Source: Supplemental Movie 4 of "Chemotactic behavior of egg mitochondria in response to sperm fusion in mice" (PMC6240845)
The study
The authors load living mouse eggs with fluorescent dyes, add sperm, and film calcium and mitochondria under the microscope. They compare inseminated eggs with unfertilized eggs, eggs injected with sperm extract, and eggs treated with drugs.

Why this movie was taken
It follows one egg after sperm addition; a companion movie shows an egg without sperm. The egg (wild-type C57BL/6N female) has had its cumulus cells and zona pellucida removed; sperm are from B6C3F1 males. Green is Oregon Green 488 BAPTA-1, brighter when calcium rises. Red is MitoTracker Red CMXRos, which labels mitochondria depending on membrane potential; red over green looks yellow or orange. White is most likely DAPI, which labels DNA; the caption does not give the colours. Single panel, reconstructed from confocal Z-stacks, about 5 min between scans. The red clock (h:min:s) runs from 0 to about 5 h 25 min; whether its zero is exactly sperm addition is not stated. No scale bar is visible.

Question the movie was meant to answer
How do the calcium signal and the distribution of mitochondria behave over time in an egg given sperm, and where are the mitochondria relative to the DNA?

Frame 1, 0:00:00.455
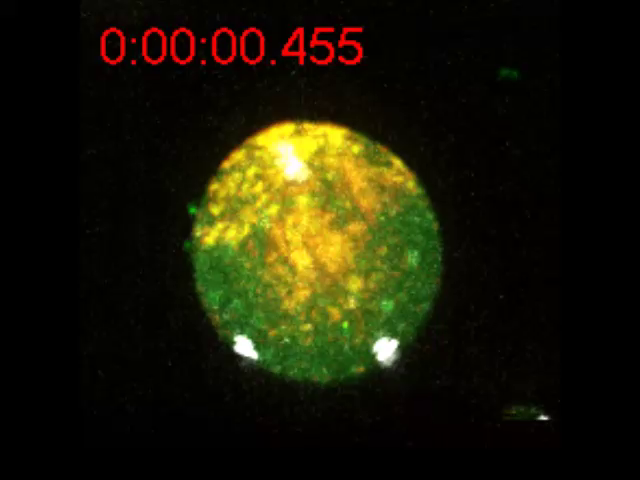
This is a mouse egg, probably arrested at metaphase II, waiting for a sperm to restart meiosis. In mouse eggs generally, a fusing sperm delivers PLCζ, which generates IP3 and releases calcium from the endoplasmic reticulum in repeated pulses. These pulses trigger cortical granule release and exit from meiosis, and mitochondria supply the ATP that pumps the calcium back. With the zona removed, sperm can reach the membrane directly. The experiment asks how calcium and mitochondria change together, and where mitochondria sit relative to the DNA.

The egg is already polarized. An elongated DNA mass near one pole is probably the maternal chromosomes on their spindle, although its brighter, more compact inner end could be a sperm head overlapping in projection. MitoTracker is most concentrated around this mass, with further clusters reaching into the central cytoplasm. The opposite cortex holds few labelled mitochondria. There, two compact DNA bodies lie at the egg's edge; they are probably sperm heads bound or newly fused, since sperm normally avoid the membrane over the spindle, though a polar-body remnant is possible for either one. Oregon Green reports calcium throughout the cytoplasm, but one frame cannot separate rest from a pulse, and scans 5 min apart will miss many brief pulses. Neither fusion nor activation is established yet.

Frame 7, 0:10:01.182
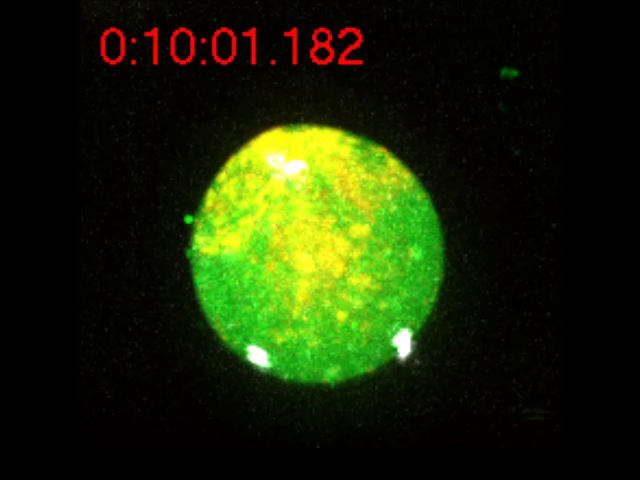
The egg has probably begun its activation response: calcium has risen across the whole cytoplasm. Oregon Green was low and steady through the scan at about 5 min, then nearly doubled in the mitochondria-poor cortex by 10 min, with a rise in every part of the egg. The two earlier scans therefore look like rest. This fits the first sperm-triggered calcium release, which in mouse eggs generally lasts several minutes [PMC10741559], and suggests that at least one sperm has fused. One raised scan cannot separate a pulse from a sustained rise, or show where it started.

The mitochondria have not visibly regrouped; they remain densest around the maternal DNA and in the central cytoplasm. MitoTracker itself is unchanged, so their shift in overlay is added Oregon Green and no sign of lost membrane potential.

The DNA near this pole now appears as a grainy mass with a bright, smooth body beside it. That body is about as compact and bright as the putative sperm heads at the opposite edge, so it is more likely a sperm head overlapping in projection than a separated set of chromatids. A slight roll of the egg would carry the maternal chromosomes out from over it. Both putative sperm heads remain compact at the opposite edge.

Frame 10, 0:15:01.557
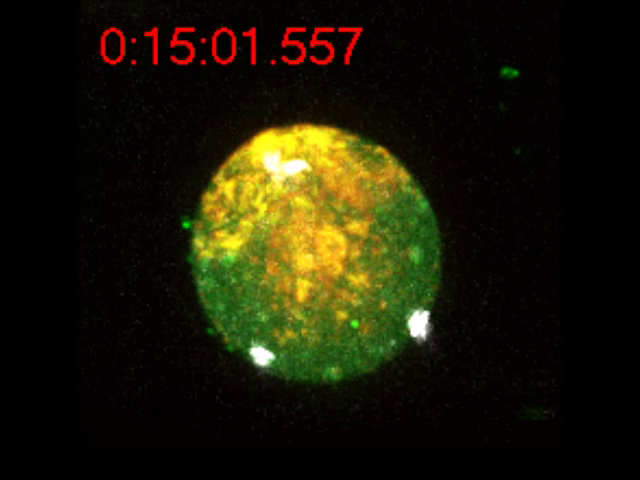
The egg has cleared most of the calcium it released: Oregon Green is back to its starting level throughout the cytoplasm, so the earlier rise was a transient rather than a sustained overload. Calcium pumps probably returned it to the endoplasmic reticulum and out of the cell, at an ATP cost that mitochondria help meet. A rise and fall within about 10 min fits a first fertilization transient, but repeated pulses, the stronger sign of sperm activation, are not yet shown.

Mitochondria hold their positions around the maternal DNA and in the central clusters, which stand out more because the calcium dye is dimmer. This transient therefore caused no visible large-scale regrouping.

The grainy maternal chromatin shifts slightly away from the compact body beside it, while that body keeps its place. Surface features of the egg shift the same way, so a slow roll explains this better than anaphase. One putative sperm head has shifted along the cortex and now protrudes beyond the egg's edge, so it is probably bound outside rather than incorporated; the other has barely moved.

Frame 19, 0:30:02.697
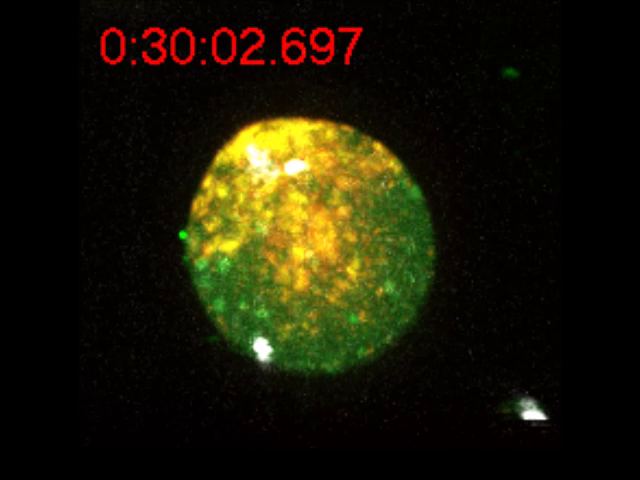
The egg is probably still at metaphase II, or only just leaving it, and is rolling slowly. Its grainy maternal chromatin moves away from the compact DNA body and a gap opens by 25-30 min. Over the same interval the dot on the egg surface and the remaining sperm head turn around the egg in the same direction as the maternal chromatin. The compact body alone stays fixed, with the size and even brightness of a sperm head. The gap is therefore better explained by the egg turning past a sperm head above or below it than by chromatid segregation. The maternal chromatin remains one mass.

Oregon Green stays close to its resting level in every scan, so no second large transient was sampled, though a brief one between scans could be missed.

Mitochondria remain around the maternal DNA and in the center, with only local reshaping of clusters. One putative sperm head is still attached at 20 min and gone by 25 min, supporting outside binding. The DNA body away from the egg was already present at the edge of the field before this, so it is a separate object. The other head stays compact at the cortex, so decondensation has not visibly begun.

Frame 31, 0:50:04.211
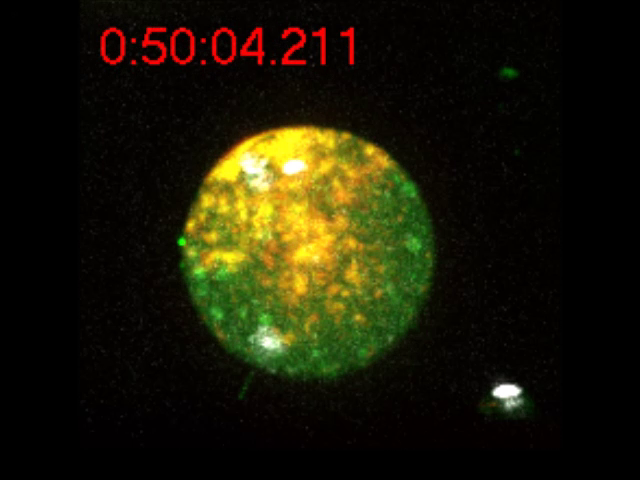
The egg has probably incorporated the remaining sperm and begun remodelling its chromatin. This DNA stays compact through 35 min, starts to spread by 40 min, and by 45-50 min covers about twice its former area, is dimmer, and lies slightly deeper in the cytoplasm. In mouse eggs, glutathione loosens protamine disulfide bonds and histones replace the protamines. This makes fusion much more convincing than the single calcium transient did. A thin filament outside the egg nearby may be a sperm tail, but its connection is not visible.

The maternal DNA remains a single grainy mass near the opposite cortex, with no polar body pinched off, so chromatid separation is not yet visible. The compact body near it keeps its size, brightness and place while the egg shifts beneath it, as a sperm head not carried by the egg would.

Oregon Green shows no further large transient, although brief pulses could be missed. MitoTracker remains concentrated near the maternal DNA and centrally, with only sparse clusters beside the sperm DNA, so decondensation begins without visible large-scale mitochondrial recruitment there.

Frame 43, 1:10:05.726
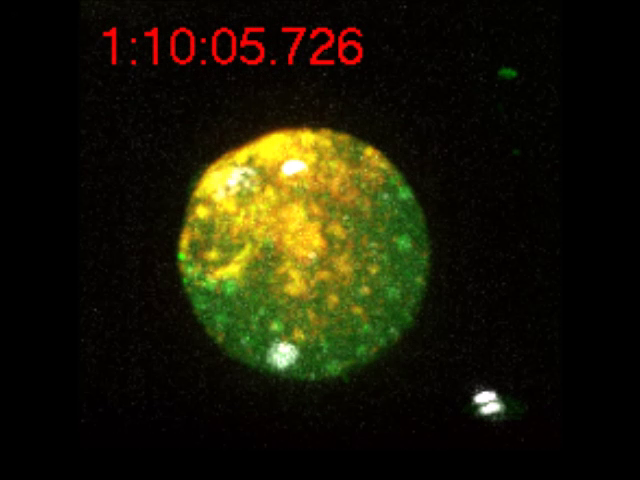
The egg is probably preparing to extrude its second polar body. From 1:05 the cortex beside the maternal chromatin flattens, leaving a shoulder over the diffuse DNA by 1:10. In mouse eggs, actomyosin reshapes the cortex above the meiotic spindle before polar-body release. The diffuse DNA also changes from a broad mass to a dimmer, patchy oblique streak, perhaps the start of chromatid separation, but no furrow is visible.

The diffuse DNA, sperm DNA and a spot on the egg surface all shift the same way around the egg, so much of this movement is probably a slight roll. The compact body does not follow and keeps its shape, as expected for a condensed sperm head overlapping in projection.

The sperm chromatin gathers from a diffuse patch into a rounder, grainy mass, consistent with continued remodelling, though no pronucleus can be claimed. Mitochondria stay concentrated around the maternal DNA and centrally, largely absent around the sperm DNA, while no egg-wide calcium rise is sampled.

The detached body away from the egg does release calcium: at 1:00 its cytoplasm is about twice as bright with Oregon Green, and it is dim again by 1:05. The egg does not change in that scan, so the body is a living cell or polar body with its own calcium control, separate from the egg.

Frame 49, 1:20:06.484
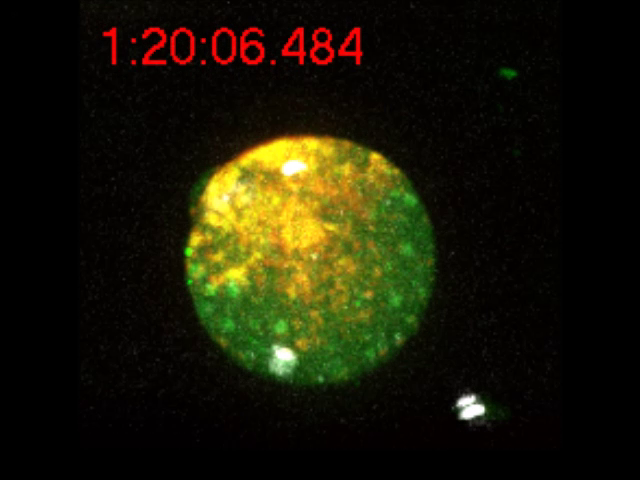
The egg has probably entered anaphase II and started extruding its second polar body. By 1:15 the maternal chromatin shows as two similar patches about a tenth of the egg's diameter apart, lying nearly parallel to the cortex as the mouse metaphase II spindle does; by 1:20 they are dimmer and less clearly resolved. Above them a pocket of cytoplasm, barely visible at 1:10, bulges from the shoulder by 1:15 and persists at 1:20. In other mouse eggs the cortex protrudes over each chromatid set as they separate [PMC8448345]. The pocket contains Oregon Green but almost no MitoTracker; mitochondria stop at its base, so the egg seems to be retaining them, as mouse eggs generally do at this division. No DNA is visible inside and no neck has closed, so a bleb without chromosomes remains possible.

The sperm chromatin changes from an even, grainy mass to a bright inner part with a diffuse outer remnant. This may be the transient recondensation known in mouse eggs around telophase II, though a changed viewing angle could contribute. Mitochondria remain sparse there. The compact body is unchanged, and no calcium transient was sampled.

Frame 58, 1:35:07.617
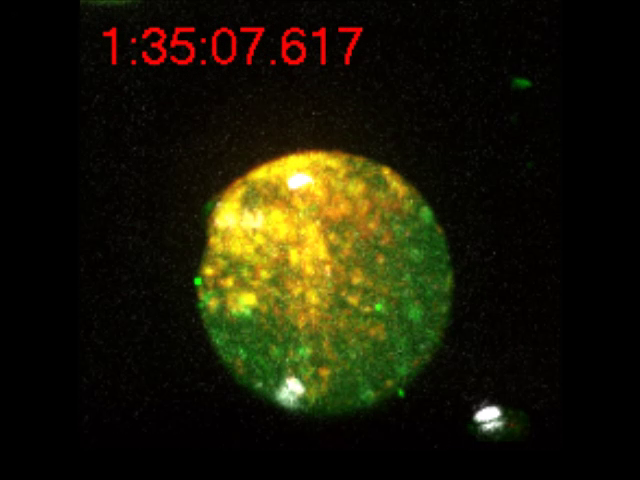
The egg is probably turning its anaphase II spindle toward the surface. The two patches of maternal chromatin are resolved again by 1:25 and clearer at 1:35, one nearer the shoulder. Their spacing stays near a tenth of the egg's diameter, but the line joining them swings from almost parallel to the cortex at 1:20 to well under 45° from the radial direction by 1:35. In mouse eggs this rotation follows chromatid separation, and it lets the ring close at the base of the polar body [PMC8448345]. The egg has not completed second polar body extrusion: the pocket over the shoulder shrinks between 1:20 and 1:35 to a thin remnant. In other eggs one of two cortical protrusions retracts as the spindle turns, so this could be normal remodelling, although egg rotation could also hide part of it.

Mitochondria still surround this chromatin, while the central cluster lengthens into a loose band toward the sperm side. Only scattered mitochondria lie near the sperm DNA, which keeps its bright part and diffuse remnant.

A second compact DNA body appears over the egg at 1:30 and is gone by 1:35, so it was probably a passing sperm. No egg-wide calcium transient was sampled.

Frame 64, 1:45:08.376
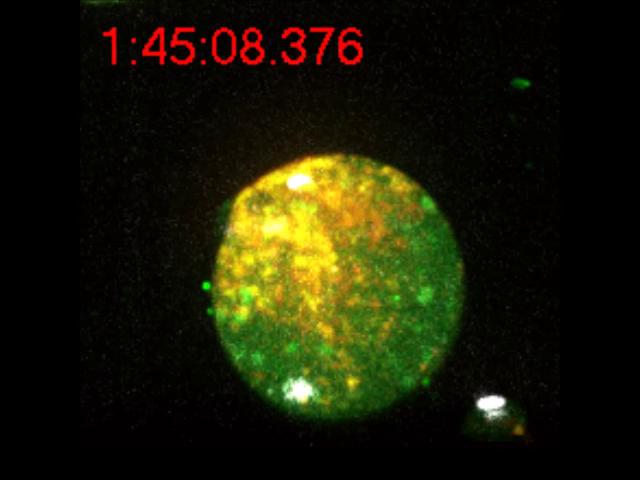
The egg is probably pulling its maternal chromatid sets apart in anaphase II. The inner patch stays bright and moves deeper relative to the shoulder, while the outer patch dims between 1:40 and 1:45, leaving a faint DNA signal at the cortex. Their spacing grows from about a tenth to about 15% of the egg's diameter, as expected if a spindle turned toward the surface is elongating. The cortex beside them flattens further. The small pocket of cytoplasm is barely visible at 1:40 and clearer by 1:45, but no neck has closed.

The compact DNA body stays put while the egg drifts beneath it, strengthening the case for a separate sperm outside the egg. The incorporated sperm chromatin gathers its diffuse remnant into one rounder, grainy mass, but no pronucleus is evident.

Mitochondria remain dense around the inner maternal set and in the curved central band, and sparse beside the sperm DNA.

Oregon Green is about 8% higher at 1:45 than at 1:40, by a similar amount in all parts of the egg, with no matching change in MitoTracker. That is well above the usual scan-to-scan variation, so this scan probably caught the start or tail of a brief calcium pulse whose peak fell between scans.

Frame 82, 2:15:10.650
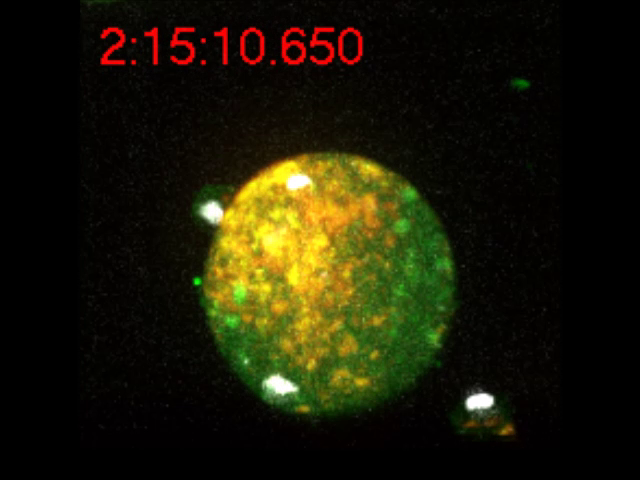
The egg is extruding its second polar body, so it is very likely completing the meiosis that sperm restarted. The outer maternal chromatid set, faint at the cortex at 1:45, brightens by 1:50, crosses the egg's outline around 1:55-2:00, and sits in the pocket as a compact mass by 2:15. This rules out a bleb without chromosomes. A slight roll probably adds to the outward displacement. The cortex rounds up again and the pocket looks more distinct, as expected if an actomyosin ring is constricting its base, but closure is not resolved.

The inner maternal set remains a pale, diffuse patch among dense mitochondria, with no pronucleus evident. Only a trace of MitoTracker appears at the pocket's edge, so the egg keeps nearly all labelled mitochondria. Inside the egg, their central band loosens into scattered clusters reaching toward the sperm side, without forming a ring around the sperm DNA.

The sperm chromatin changes from round and grainy to brighter and elongated, consistent with telophase recondensation, although rotation could contribute. No calcium transient was sampled.

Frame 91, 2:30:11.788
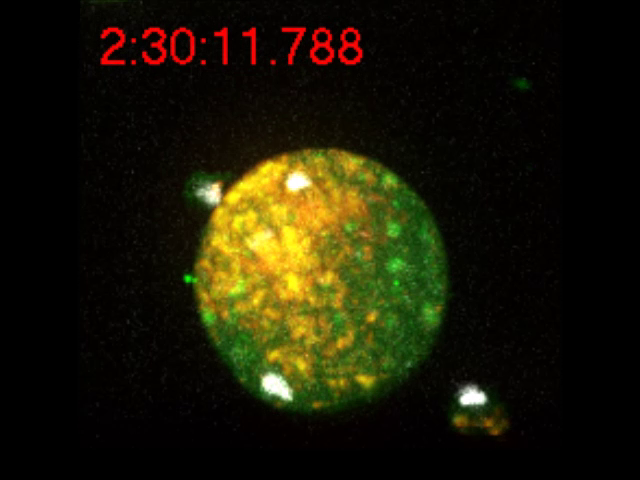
The egg is probably in late telophase II, with the second polar body still forming or newly sealed. Between 2:15 and 2:25 the polar-body DNA changes from a compact mass to a dimmer, grainier, broader patch, consistent with maternal chromatids loosening after segregation, although turning could contribute. A trace of MitoTracker overlaps this DNA on its egg-facing side. The pocket stays against the egg, and closure cannot be resolved.

The inner maternal set remains a pale patch among dense mitochondria, slightly clearer by 2:30, with no pronucleus evident. The sperm chromatin stays bright and elongated, its outline a little smoother, so telophase-like condensation probably persists. Mitochondria now reach it: clusters extend from the center toward the sperm side, and MitoTracker just around the sperm DNA rises by about half between 2:15 and 2:30, while equally peripheral cytoplasm elsewhere stays low. A slight roll could bring clusters into line with it, but they are no longer absent there.

The egg drifts and rolls slightly. The compact DNA body again does not follow, supporting a separate sperm. The DNA body away from the egg carries cytoplasm and MitoTracker-positive clusters, so it is probably the detached first polar body or a cell fragment.

Oregon Green is about 5% higher across the egg at 2:20 than in the scans before and after. This small rise may be the edge of another missed pulse, but it is close to the usual variation.

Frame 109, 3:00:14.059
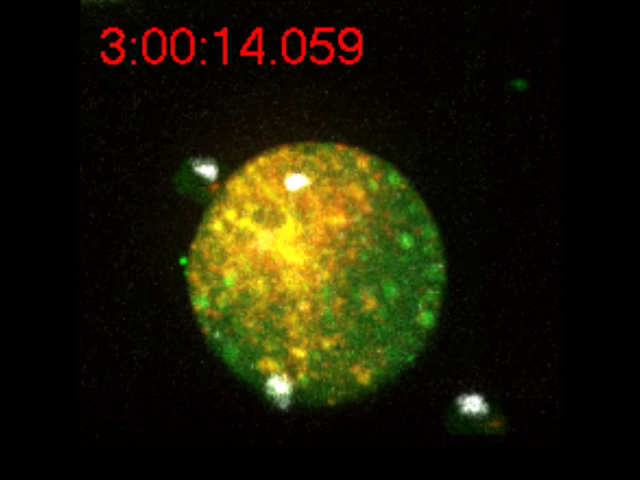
The egg is probably raising a fertilization cone over the incoming sperm while it reorganizes its mitochondria on leaving meiosis. From 2:35 the cortex over the sperm chromatin becomes pointed, and at 2:50 it stands out about twice as far as at 2:15, with the tip of the DNA at the egg's outline. In mouse zygotes the male pronucleus assembles inside such a cone [PMC7864974]. The chromatin is narrow until about 2:45, then broader and grainier by 3:00, suggesting renewed decondensation, although rotation could contribute. Mitochondrial clusters collect against its inner side, where MitoTracker at 2:45 is more than twice its 2:15 level, but they do not encircle it.

From about 2:50 coarse clusters elsewhere give way to a finer spread, while the accumulation beside the inner maternal DNA stays dense, with short streaks reaching outward by 3:00. This probably reflects microtubules rearranging as the meiotic spindle disassembles. A small rounded area poor in mitochondria appears beside the pale maternal DNA at 2:55-3:00. It could be a vesicle or a gap, as no DNA is evident in it.

The second polar body stands out more distinctly. Its DNA shifts away from the egg and looks more compact, leaving a spot of MitoTracker at the junction; a narrowing neck is likely, though closure remains unresolved. MitoTracker fades in the detached body, but clipping at the imaging volume's edge could explain that. No large calcium transient was sampled.

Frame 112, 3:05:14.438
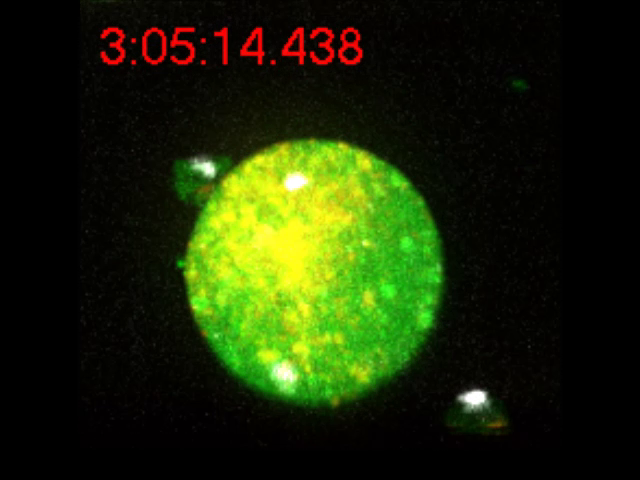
The egg is again releasing calcium, now late in the exit from meiosis. Oregon Green rises by about 70-90% in mitochondria-poor cytoplasm within one scan interval, while the detached body changes much less, so a general change in illumination is unlikely. This is the first large egg-wide rise sampled since 10 min and strengthens the case for repeated sperm-triggered release. Mouse eggs typically show 10-20 spikes over 3-4 h [PMC10741559], so others probably fell between scans; one scan cannot show how long this rise lasts.

The second polar body brightens by about 80%, nearly as much in proportion as the egg. Part may be light from the egg, but most probably reports calcium or IP3 passing through an open bridge, or a release of its own, so closure stays unresolved.

MitoTracker stays densest beside the maternal DNA. The shift in overlay mostly reflects added Oregon Green, so neither rapid regrouping nor depolarization can be inferred. The mitochondria-poor round area persists faintly.

The cone over the sperm chromatin is subsiding. The DNA has moved inward from about nine-tenths to about three-quarters of the egg's radius since 3:00 and looks softer-edged, consistent with renewed decondensation, though the brighter cytoplasm could contribute to the soft edge.

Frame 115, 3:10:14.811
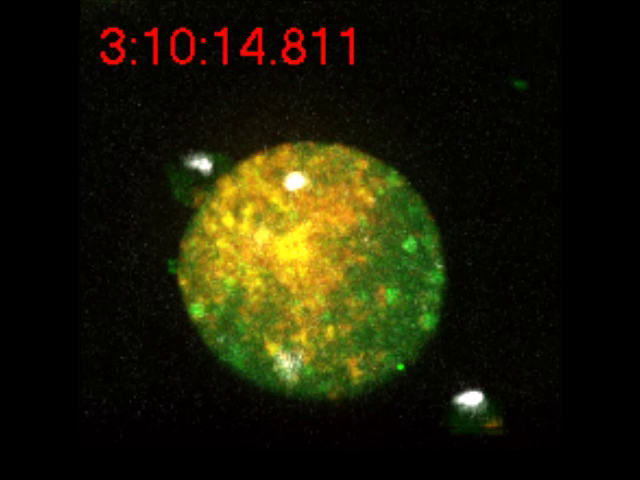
The egg has cleared the calcium again, so the rise at 3:05 was a second large transient, no more than about 10 min long at this sampling. Oregon Green falls throughout the cytoplasm, including the mitochondria-poor side. Two rises that each recover support sperm-triggered oscillations, though their true spacing is unknown.

The egg also flattens its fertilization cone. The point over the sperm chromatin, still prominent at 3:00, is gone by 3:10, which makes the egg shorter along that axis. The sperm chromatin has moved inward by about a fifth of the egg's radius in those 10 min. In mouse zygotes the flattening cone drives this first fast inward step of the male pronucleus, helped by local actin [PMC7864974]. A roll alone would not remove the point.

The sperm chromatin spreads into a broader, dimmer, grainier patch even as the cytoplasm around it darkens, so brighter cytoplasm no longer explains its soft edge. Renewed decondensation is now more likely, although no pronuclear boundary is visible.

Mitochondria stay densest beside the pale maternal DNA, with clusters touching the inner side of the sperm chromatin but no ring. Their dense core survives the transient, which argues against marked depolarization. The second polar body dims back to its earlier level; closure remains unresolved.

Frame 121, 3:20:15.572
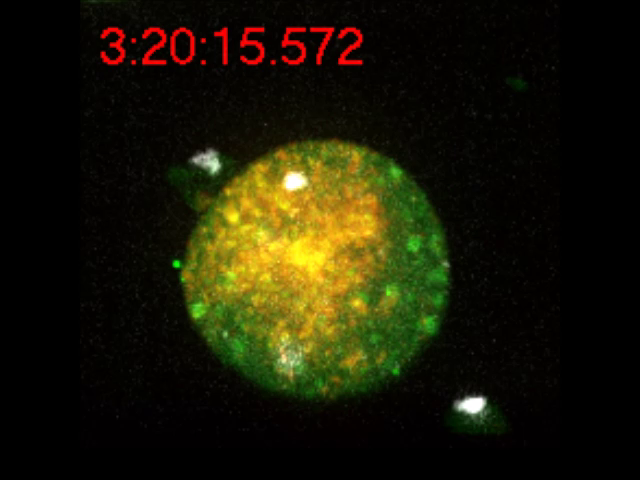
The egg is gathering its mitochondria inward as both parental chromatin sets loosen, which fits the exit from meiosis. Between 3:10 and 3:20 MitoTracker falls by about a quarter in the outer cytoplasm and rises by about an eighth in the center, so separate clusters blend into a more continuous central mass with a sharper border. This begins within 15 min of the 3:05 calcium rise. Transport on rearranging microtubules is a likely route, although calcium-driven contraction and cone flattening may contribute and this movie cannot separate them.

The inner maternal chromatin, compact at 3:10, is about one and a half times broader and 40% dimmer at its peak by 3:20. That fits chromosomes decondensing toward a pronucleus. It lies about halfway between the egg's center and its surface on the polar-body side, among dense mitochondria but beside their densest core. A small mitochondria-poor area beside the core shows no DNA.

The sperm chromatin becomes dimmer and more speckled over the same scans, with no pronuclear boundary. Mitochondria reach its inner side without encircling it.

The second polar body's DNA changes from compact to dimmer and irregular, through loosening or turning. Oregon Green stays low in both new scans, so no third large transient was sampled.

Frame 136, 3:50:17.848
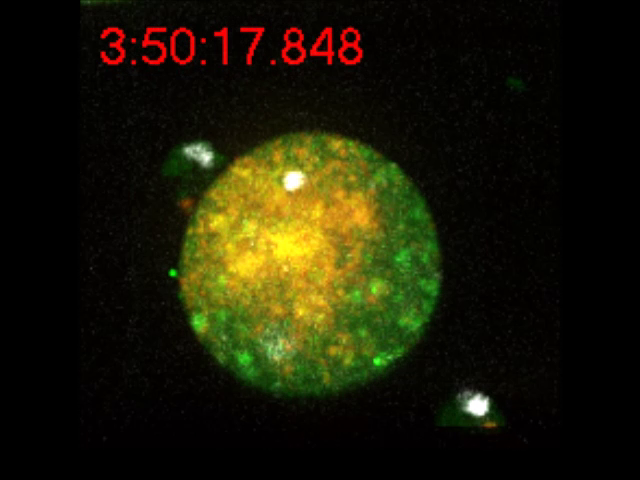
The egg is probably moving from meiotic exit toward interphase. Its sperm chromatin goes on loosening: the DNA signal is fainter by 3:35-3:50 and lies deeper, at about two-thirds of the egg's radius. That fits continued decondensation and perhaps inward transport, but a slight roll could also shift it, and no pronuclear boundary shows.

The maternal DNA leaves only a faint, broad trace about halfway from the center toward the polar-body side, as expected if the same DNA is spreading through an enlarging nucleus. MitoTracker is slightly lower over this trace than just around it, most clearly at 3:25-3:40. It may be an early maternal pronucleus lying within the mitochondrial mass, but no outline is resolved.

Mitochondria stay gathered in the central cytoplasm. By 3:50 their single compact core has broadened into adjoining dense patches, displaced slightly toward the polar-body side, while the sperm DNA still has no ring of them.

The second polar body is more clearly set off, and its DNA stays irregular and grainy. The MitoTracker spot at its junction now sits just outside the egg's outline, then dims, so it may be polar-body cytoplasm or a tiny fragment. This favors a closed or very narrow bridge. No large calcium transient was sampled, although no scan is shown between 3:40 and 3:50.

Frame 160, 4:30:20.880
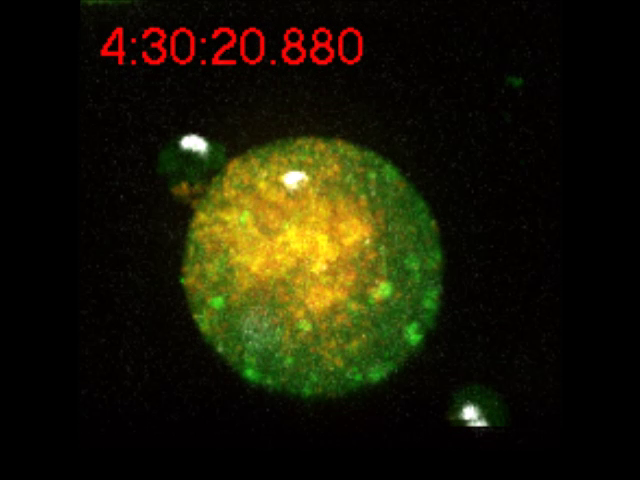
The egg is probably forming its paternal pronucleus. Between about 4:00 and 4:30 the sperm chromatin spreads from an irregular grainy patch into a fainter, rounder area about a fifth wider, where MitoTracker is clearly lower than in the cytoplasm just around it. This fits a nuclear envelope closing around decondensed chromatin and swelling by import. In mouse zygotes the male pronucleus forms about 4 h after insemination and then moves inward slowly [PMC7864974], but no sharp boundary or nucleoli are resolved here.

Mitochondria stay in the central cytoplasm, where the dense patches merge into a broad band by 4:30. They thin out beside the sperm chromatin rather than gathering around it. The faint maternal trace fades into the background after about 4:05, so whether mitochondria ring a maternal pronucleus cannot be judged.

The second polar body looks rounder and its DNA more compact between 4:00 and 4:10, probably because it turned. The compact body over the egg also changes outline slightly but keeps the place it has held while the egg moved, so it is still best read as a separate sperm. A sperm head touches the egg's edge at 4:00 and is gone by 4:05-4:10. No large calcium transient was sampled.

